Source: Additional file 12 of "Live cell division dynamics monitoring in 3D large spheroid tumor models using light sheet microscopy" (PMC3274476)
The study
The authors build a light-sheet microscope (SPIM) and sample holders to film living multicellular tumor spheroids, grown from human cancer cells, in 3D, and test whether cell division can be followed in them.

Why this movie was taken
It is the drug-treatment test. The spheroid is made of HCT116 human colon carcinoma cells; only a subpopulation expresses histone H2B fused to the far-red protein HcRed, which labels nuclei and chromosomes (shown in grey), so unlabelled cells are not visible. The spheroid was incubated in 100 nM paclitaxel, a microtubule-stabilizing drug, for a few hours before filming and kept in it during filming. Single panel: each frame is a maximum projection of an enlarged region of a stack of 200 slices 1 µm apart, taken every 3 min (10× objective, NA 0.3) at 37°C and 5% CO2. The printed clock runs from 0 to 99 min. White arrows mark cells the authors point out. A scale bar is drawn; its length is not stated for this movie. Time-lapse drift was compensated by shifting images.

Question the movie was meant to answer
How do the nuclei and chromosomes of cells in a living spheroid behave over time in the presence of paclitaxel?

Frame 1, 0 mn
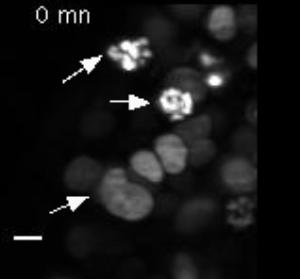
HCT116 cells in this spheroid normally divide by condensing their chromosomes, breaking down the nuclear envelope and capturing kinetochores with dynamic microtubules. A bipolar spindle then aligns the chromosomes and the assembly checkpoint releases anaphase, on average about 27 min after condensation in untreated HCT116 spheroids (PMC5993719). Paclitaxel stabilizes microtubules and damps their dynamics; at 100 nM it arrests most HCT116 cells in ordinary culture (PMC5081682). The movie asks whether that happens inside a 3D tissue, reading only chromatin, through H2B-HcRed; spindles and unlabelled neighbours stay unseen.

After a few hours in drug, the labelled cells are already in mixed states. Most are in interphase, with smooth, evenly filled nuclei whose differing brightness probably reflects reporter expression and depth. Two arrowed cells hold intensely bright, condensed chromatin but no single metaphase plate: the upper one has scattered clumps, the other a ring-like array with dark openings, perhaps chromosomes arranged around one or more microtubule arrays. A dimmer cell at the tissue's edge of view has its chromatin in separate granules and may also be mitotic. The third arrowed cell has an intact, unusually large and faintly mottled nucleus, which could be late G2 or early prophase; the smaller lobe against it may be a second nucleus overlapping in projection. Nearby compact bright bodies could be pyknotic fragments or tightly packed mitotic chromatin. One frame cannot establish arrest; persistence will.

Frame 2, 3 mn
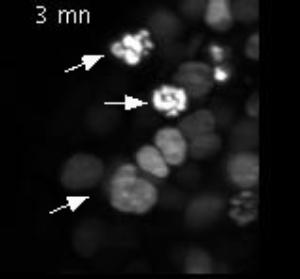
The two arrowed mitotic cells stay condensed, as a checkpoint-held cell would, though three minutes is far too short to separate arrest from ordinary prometaphase. In the ring-like cell, the chromatin block that sat beside the ring now looks continuous with it, while the dark openings and the small outlying clump remain; the signal here is saturated, so small gaps may be hidden. Chromosomes may be shifting slightly on stabilized microtubules, but nothing segregates toward poles. The upper cell keeps its separate clumps and the cleft between them.

The ring-like cell has slid relative to its neighbours. Because nuclei across the field are displaced by different amounts, slight rotation of the spheroid, projecting cells at different depths differently, explains this better than migration, and could also account for part of the ring's changed outline.

The third arrowed cell's nucleus looks rounder and more coarsely mottled, possibly early chromatin condensation before mitosis. The smaller lobe still lies against it; in the authors' companion 3D reconstruction it is a separate, touching nucleus. The dim cell at the edge still shows coarse strands with gaps, supporting mitotic condensation.

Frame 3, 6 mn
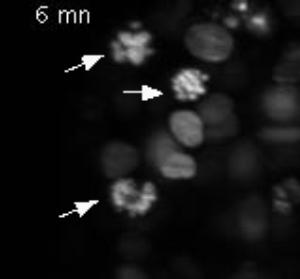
The third arrowed cell now appears to be in mitosis. Its large, mottled nucleus has been replaced by coarse condensed chromatin in a horseshoe around a dark centre. In other human cells, early prometaphase chromosomes form such a ring around the spindle after nuclear envelope breakdown, so paclitaxel at this dose is probably not blocking mitotic entry. The earlier mottling is then best read as prophase condensation, and the smaller lobe, now gone from its side, as a neighbour.

Full condensation in three minutes would be abrupt. Neighbouring nuclei have also shifted by very different amounts, so spheroid rotation, or a gap longer than the clock implies, limits confidence in the timing. The cell's identity is better supported, because the authors' companion 3D reconstruction follows it as one cell through this step.

The other two arrowed cells remain condensed without anaphase. The upper is still clumped, with small chromatin bodies set apart from its main mass; the former ring now looks like a granular mass with one outlier, from chromosome rearrangement, a changed viewing angle or the less saturated display.

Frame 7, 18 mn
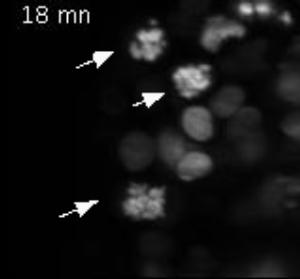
An unarrowed cell enters mitosis in the continued presence of paclitaxel. Its smooth oval nucleus becomes mottled with a brighter rim by 15 min, probably as chromatin condenses against the envelope, then within three minutes collapses into a dense, curved mass. That speed fits nuclear envelope breakdown, after which chromosomes gather around the forming asters. The third arrowed cell passed through a similar horseshoe, so I should soften my doubt about its abrupt change: a real three-minute transition is plausible.

That third cell does not go on to form a plate. Its horseshoe fills in over about six minutes, and by 18 min dark clefts divide the chromatin into several blocks, suggesting chromosomes distributed among multiple asters, although spindles are unseen.

The other two arrowed cells remain condensed: the upper keeps its clumps, while the middle one briefly shows a dark centre and then spreads slightly. Neither enters anaphase in 18 min, consistent with checkpoint delay but still too short to prove arrest.

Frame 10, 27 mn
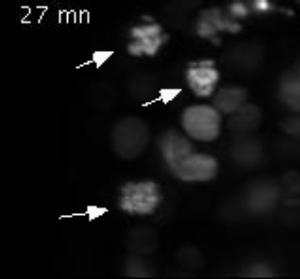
The mitotic cells keep rearranging condensed chromosomes without separating them into two sets, as expected if stabilized microtubules still form asters and hold chromosomes but cannot build one tensioned bipolar spindle. The unarrowed cell that recently entered mitosis shows this best: its curved mass breaks into clumps over 21–27 min, with a small outlier, instead of tightening into a plate.

The middle arrowed cell first gathers its chromatin into a compact ring around a dark centre. A thin row of chromatin then stands apart from it at 24 min. This is probably not anaphase, because the row is much smaller than the rest and the gap does not clearly widen by 27 min; chromosomes held at a separate aster are more likely.

The third arrowed cell loses its clefts and becomes evenly granular, so the blocks I assigned to multiple asters were not stable and may partly have reflected viewing angle. The upper cell stays clumped, and its 27 minutes without anaphase still fit either checkpoint delay or a slow prometaphase.

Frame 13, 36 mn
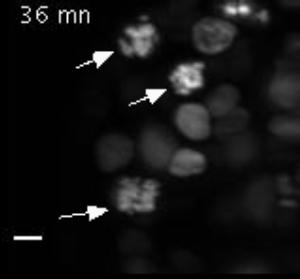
The mitotic cells remain held with condensed chromosomes, with stabilized microtubules apparently shuffling them without creating the tension that would satisfy the checkpoint. In the middle cell, the thin chromatin row rejoins the main mass between 27 and 33 min, leaving a compact ring with a dark centre, so the row was not an anaphase set. The third cell is a ragged, granular mass without a plate at 33 min, about 27 min after its horseshoe was first seen and roughly twice the average prometaphase in untreated HCT116 spheroids (PMC5993719). The upper cell keeps small outlying chromatin bodies beside its clumps, possibly chromosomes trapped near a pole. It and the middle cell have now gone at least 33 min without anaphase, suggestive of delay.

The unarrowed cell that condensed at 18 min loosens into a coarse, ragged mass but neither aligns nor decondenses.

The view stamped 36 min repeats the 15-min image of every cell, including that unarrowed cell's intact, bright-rimmed nucleus. It is therefore not a return to prophase, a new cell or a change in the third cell, and it tells nothing about the system at 36 min.

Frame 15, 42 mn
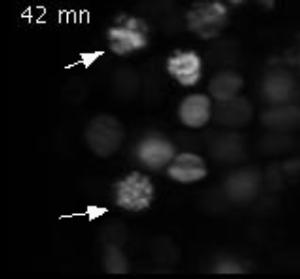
The mitotic cells still fail to divide. The unarrowed cell that condensed at 18 min remains a coarse, ragged chromatin mass at 39–42 min, partly overlapped by a bright body, so by the clock it too has spent more than 20 min condensed without a plate. No new cell is seen entering mitosis here.

The upper cell gathers part of its chromatin into an oblique bar by 42 min, with dimmer material on both sides. This could be partial alignment on a weak spindle, leaving other chromosomes off the plate, or a chance view of clustered chromosomes; it is not a clean plate. The middle cell keeps a ring around a dark centre with a lobe attached, and no two sets separate. The third cell, ragged at 33 min, is a more evenly granular ball, its chromosomes spread through the cell without alignment.

The grooved nucleus below them now shows a sharp boundary between a dim and a bright part. Its chromatin stays smooth, and the boundary runs parallel to bands in other nuclei, so light-sheet shadowing or two overlapping nuclei are both possible.

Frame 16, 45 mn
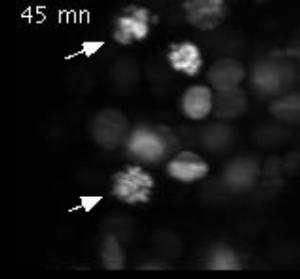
The mitotic cells keep their chromosomes condensed and mobile without separating them, as expected if paclitaxel-stabilized microtubules can hold chromosomes but cannot tension a bipolar spindle. In the upper cell, the oblique bar remains its brightest part, with clumps on both sides and a small detached body, so the partial alignment, if that is what it is, stays incomplete. The middle cell becomes more knobbly around its dark centre, still as one mass after 45 min by the clock.

The third cell's granules now read as short, rod-like strands reaching a ragged edge, probably individual chromosomes scattered through the cell. Its horseshoe was seen 39 min earlier by the clock and its chromatin has stayed condensed since, so this is an extended prometaphase-like state.

The coarse cell near the top, the one that condensed at 18 min, keeps its strands now that the bright neighbour no longer covers it, confirming that its texture is its own. In the grooved nucleus the dim part shrinks above a sharp straight boundary, from light-sheet shadowing or from two overlapping nuclei.

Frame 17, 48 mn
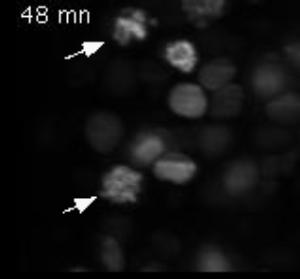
The middle cell again gathers its condensed chromosomes into a ring, its knobbly mass opening around one dark centre within three minutes. The ring's return suggests a recurring organizing centre, probably chromosomes pushed or held around a stabilized microtubule array. A metaphase rosette seen down the spindle axis would look similar, and untreated HCT116 cells slowed in prometaphase by physical confinement also keep a ring with a central lumen (PMC5993719), so the ring alone does not prove an abnormal spindle. The stronger evidence is that no anaphase follows in 48 min by the clock.

The upper cell keeps its oblique bar, side clumps and small detached body almost unchanged, so that body is a persistent outlier, perhaps a chromosome stranded away from the main spindle. The third cell remains filled with short strands, with a faint projection at its lower edge. Its softer texture is not evidence of decondensation, because interphase nuclei dim too.

The third cell and the two-part nucleus shift together, while the nucleus below the ring looks broader, consistent with further spheroid rotation. The two-part nucleus keeps its sharp boundary at an unchanged angle, as shadowing along the light sheet would.

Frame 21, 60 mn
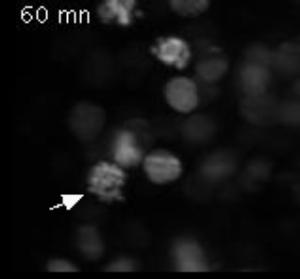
Three arrowed cells stay in mitosis, their chromosomes condensed but never sorted into two sets. The upper and middle cells have now gone about 60 min by the clock without anaphase, roughly twice the average from condensation to anaphase in untreated HCT116 spheroids (about 27 min; PMC5993719), so checkpoint delay is the likelier reading, although this movie has no untreated control of its own. The upper cell keeps its bright bar, flanking clumps and stranded body as it drifts out of view. The middle cell's ring becomes knobbly at 54 min, then re-forms with small clumps projecting from its rim, suggesting that chromosomes still move around a persistent organizing centre without aligning stably.

The third cell remains a ball of short strands, with gaps opening and closing and a ragged lower edge, about 54 min after its first horseshoe. Scattered, unaligned chromosomes fit this, although many of its strands now lie along the light-sheet striping. The unarrowed cell that condensed at 18 min also stays coarse where it is still in view.

The two-part nucleus now looks like one rounded nucleus crossed by parallel bands, which favours striping over two nuclei or a fold.

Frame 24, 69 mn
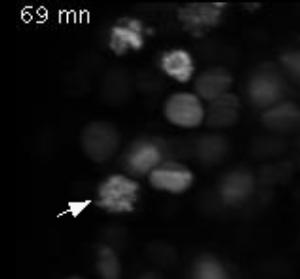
The middle cell keeps reorganizing condensed chromosomes without dividing. Its ring loosens by 63 min and spreads by 66 min into a broader mass, with a brighter core and dimmer clumps on both sides separated by gaps. Chromosomes are probably drifting away from a microtubule array that still holds the core. The clumps do not form two matched sets, so this is not anaphase.

The third cell remains a ball of short strands with a frayed edge at 63–66 min, about an hour after its horseshoe, with neither a plate nor decondensation. The upper cell is cut off at the edge of view, but its visible part is still bright and clumped. Beside it, the visible part of the unarrowed cell that condensed at 18 min remains coarse, a further cell held in mitosis.

The view stamped 69 min repeats the 48-min image of every cell. The compact ring, the whole upper cell and the sharply divided interphase nucleus in it are therefore earlier states, not changes in three minutes. They neither show a regathered ring nor extend the time without anaphase.

Similar parallel bands cross several interphase nuclei at 63–66 min, so light-sheet striping explains the divided nucleus better than apposed cells or a fold.

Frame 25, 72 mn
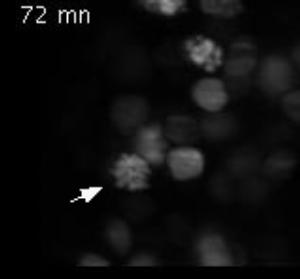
The middle mitotic cell keeps its chromosomes loosely spread without dividing. Compared with 66 min its pattern changes little: a bright, rounded core that still seems to enclose a dark centre, with small separate clumps on both sides and one below. Weakly held chromosomes have probably scattered while most stay gathered at a stabilized microtubule array. Apoptotic fragmentation is an alternative, but it usually gives smoother, rounder and more separate bodies. With no two sets forming by 72 min on the clock, this still looks like checkpoint delay.

The arrowed third cell keeps its short strands and frayed rim, where many seem to point outward. This could be chromosome arms pushed away from a central microtubule array, but many strands also lie along the light-sheet striping, so the evidence is weak. It still shows neither a plate nor decondensation, 66 min after the horseshoe by the clock. The upper cell is mostly out of view, so its state cannot be judged.

The cells have barely moved relative to one another since 66 min. The banded nucleus is now almost evenly bright, which again argues that its sharp boundary was optical.

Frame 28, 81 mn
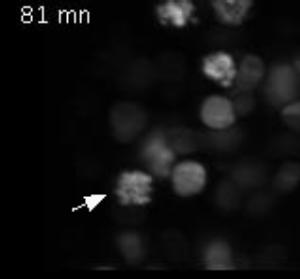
The arrested cells still hold condensed chromosomes in one mass, and those chromosomes remain mobile. In the middle cell, the scattered clumps regather by 75 min, loosen slightly, then form a compact mass around a dark centre by 81 min, with a small clump still on one side. This return argues against the apoptotic fragmentation I considered. It fits chromosomes drawn back to a persistent microtubule array; in HeLa cells, paclitaxel-induced asters often coalesce over time (PMC4015978), though no spindle is visible here.

The third cell, about 75 min after its horseshoe by the clock, trades its frayed strands for coarser, blocky clumps with a ragged edge. It has neither aligned nor decondensed.

The upper cell comes partly back into view with its bright bar, side clumps and stranded body, and still shows no anaphase. Beside it, the unarrowed cell that apparently condensed at 18 min shows coarse chromatin around a darker centre, prometaphase-like about an hour later. Interphase neighbours stay smooth, so the drug's visible effect remains confined to cells in mitosis.

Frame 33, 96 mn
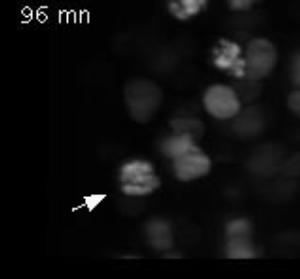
The mitotic cells remain held with condensed chromosomes, by the clock 96 min without anaphase for the middle cell and about 90 min after the third cell's horseshoe. In the middle cell, the ring is still recognisable at 87 min with a small clump below it, then loosens over the next nine minutes into separate clumps, some trailing to one side. This repeats the earlier scatter, probably because stabilized microtubules hold chromosomes without lasting biorientation; the uneven spread is not two segregating sets.

The third cell loses its ragged edge and from about 84 min its chromatin sorts into a thick outer band on one side and a thinner one on the other, with strands and clefts between. The bands could suggest a very slow, bridged anaphase, but the cell's chromatin does not lengthen across them between 84 and 96 min, and the clefts nearly follow the light-sheet striping. Coarse, bright chromatin also argues against slippage into interphase. The upper cell keeps its bright clumps but is too cut off to judge.

Two interphase nuclei, separate at 81 min, come to abut and partly overlap. They are not new daughters; spheroid rotation probably brings them together in projection.

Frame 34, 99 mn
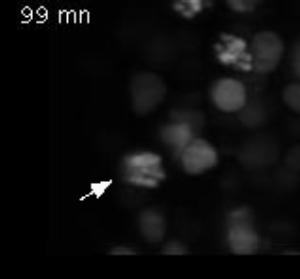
The movie ends with the mitotic cells still holding condensed chromosomes and no completed division. The third cell keeps the arrangement it has had since about 84 min, a thick chromatin block on one side and a thinner band on the other, with separate strands and wide clefts between. These could suggest anaphase, but the outer bands are unequal, strands still lie between them, and they have not moved farther apart over this quarter of an hour. Unaligned chromosomes spread on stabilized microtubules are more likely. The clefts also run almost parallel to the light-sheet striping, which may deepen them.

The middle cell keeps its scattered clumps and side extension, now 99 min by the clock without anaphase; allowing for the two repeated views, the true time could be as short as 93 min. The upper cell is cut off but still clumpy. The overlapping interphase nuclei become more distinct, supporting a projection effect. Overall, this fits prolonged checkpoint delay in the spheroid: untreated HCT116 spheroid cells average about 27 min from condensation to anaphase (PMC5993719). Without a matched control or a view of eventual exit, permanent arrest is not shown.

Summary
Dividing HCT116 cells condense their chromosomes, break down the nuclear envelope and use dynamic microtubules to biorient chromosomes, which silences the spindle checkpoint. Paclitaxel suppresses those dynamics. H2B-HcRed shows only the chromatin outcome.

At 0 min most labelled nuclei are smooth and in interphase, while the upper and middle arrowed cells already hold condensed chromatin. Neither divides while it can be followed. The middle cell's chromatin alternates between a ring (0, 33, 48, 60, 87 min) and a looser mass with separate clumps (63–72, 93–99 min). The upper cell keeps a bright oblique bar from 42 min, flanked by clumps and a stranded body, perhaps incomplete alignment, until it is partly cut off.

The third arrowed cell appears to enter mitosis by 6 min, passes from horseshoe to granules to short strands (45–72 min), and from about 84 min shows two unequal outer bands that do not move apart. An unarrowed nucleus condenses between 15 and 18 min and stays coarse while in view, so cells still enter mitosis in the drug and are then held. Probably the checkpoint holds these cells while stabilized microtubules shift their chromosomes. Spheroid rotation also changes their outlines. The views stamped 36 and 69 min repeat those of 15 and 48 min, so they show no new states.

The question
The movie answers this partly. In paclitaxel, interphase nuclei stay smooth, some cells enter mitosis (3–6 and 15–18 min), and mitotic chromosomes stay condensed and keep rearranging without a clean plate, anaphase or return to interphase. The frames at 0, 27, 45, 72 and 99 min show this best: the middle cell remains condensed for 99 min by the clock (at least 93 min if the two repeats add no time), and the third for about 87–93 min. In untreated HCT116 spheroids, condensation to anaphase averages about 27 min, and only 1% of cells spend over 40 min in prometaphase (PMC5993719). In the authors' untreated companion movie, an already condensed cell separates its chromosomes about 21 min after first view, if its frames are 3 min apart. This supports prolonged mitotic delay. Permanent arrest, multipolar spindles and a drug-specific effect remain unproven, because there is no matched control, spindle label or later outcome. The outer bands at 84–99 min cannot fully exclude abnormal segregation.

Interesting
First, the middle cell's chromatin repeatedly returns to a ring, perhaps because one microtubule array recaptures scattered chromosomes. Paclitaxel-induced asters can coalesce in HeLa cells (PMC4015978), but untreated HCT116 cells slowed by confinement also keep chromosome rings (PMC5993719), so the ring need not be a drug effect. I am moderately sure of the recurrence but unsure of the cause, since rotation could reveal a rosette end-on. Labelling microtubules and centrosomes, and analysing the full 3D stacks, would separate these.

Second, the third cell shows fine, scattered strands (45–72 min) where the other two arrowed cells show thick clumps. Cells that have spent less time in mitosis may have less compacted chromosomes, or local drug exposure may differ. My confidence is low, because there are few cells and many strands lie along the light-sheet striping. Chromatin volume could be measured against time since envelope breakdown and depth in the spheroid, with light sheets from several angles.

Third, the interphase nuclei show no clear clusters of micronuclei after hours in drug, so slippage may still be rare here. This would fit 2D cultures of HCT116 in 100 nM paclitaxel, where arrest peaks at 20–25 h and most cells are back in interphase after 35 h (PMC5081682). My confidence is low, because small micronuclei could be missed and many cells are unlabelled. Filming for 24–48 h with an envelope marker and a caspase reporter would show whether arrested cells slip, die or divide.

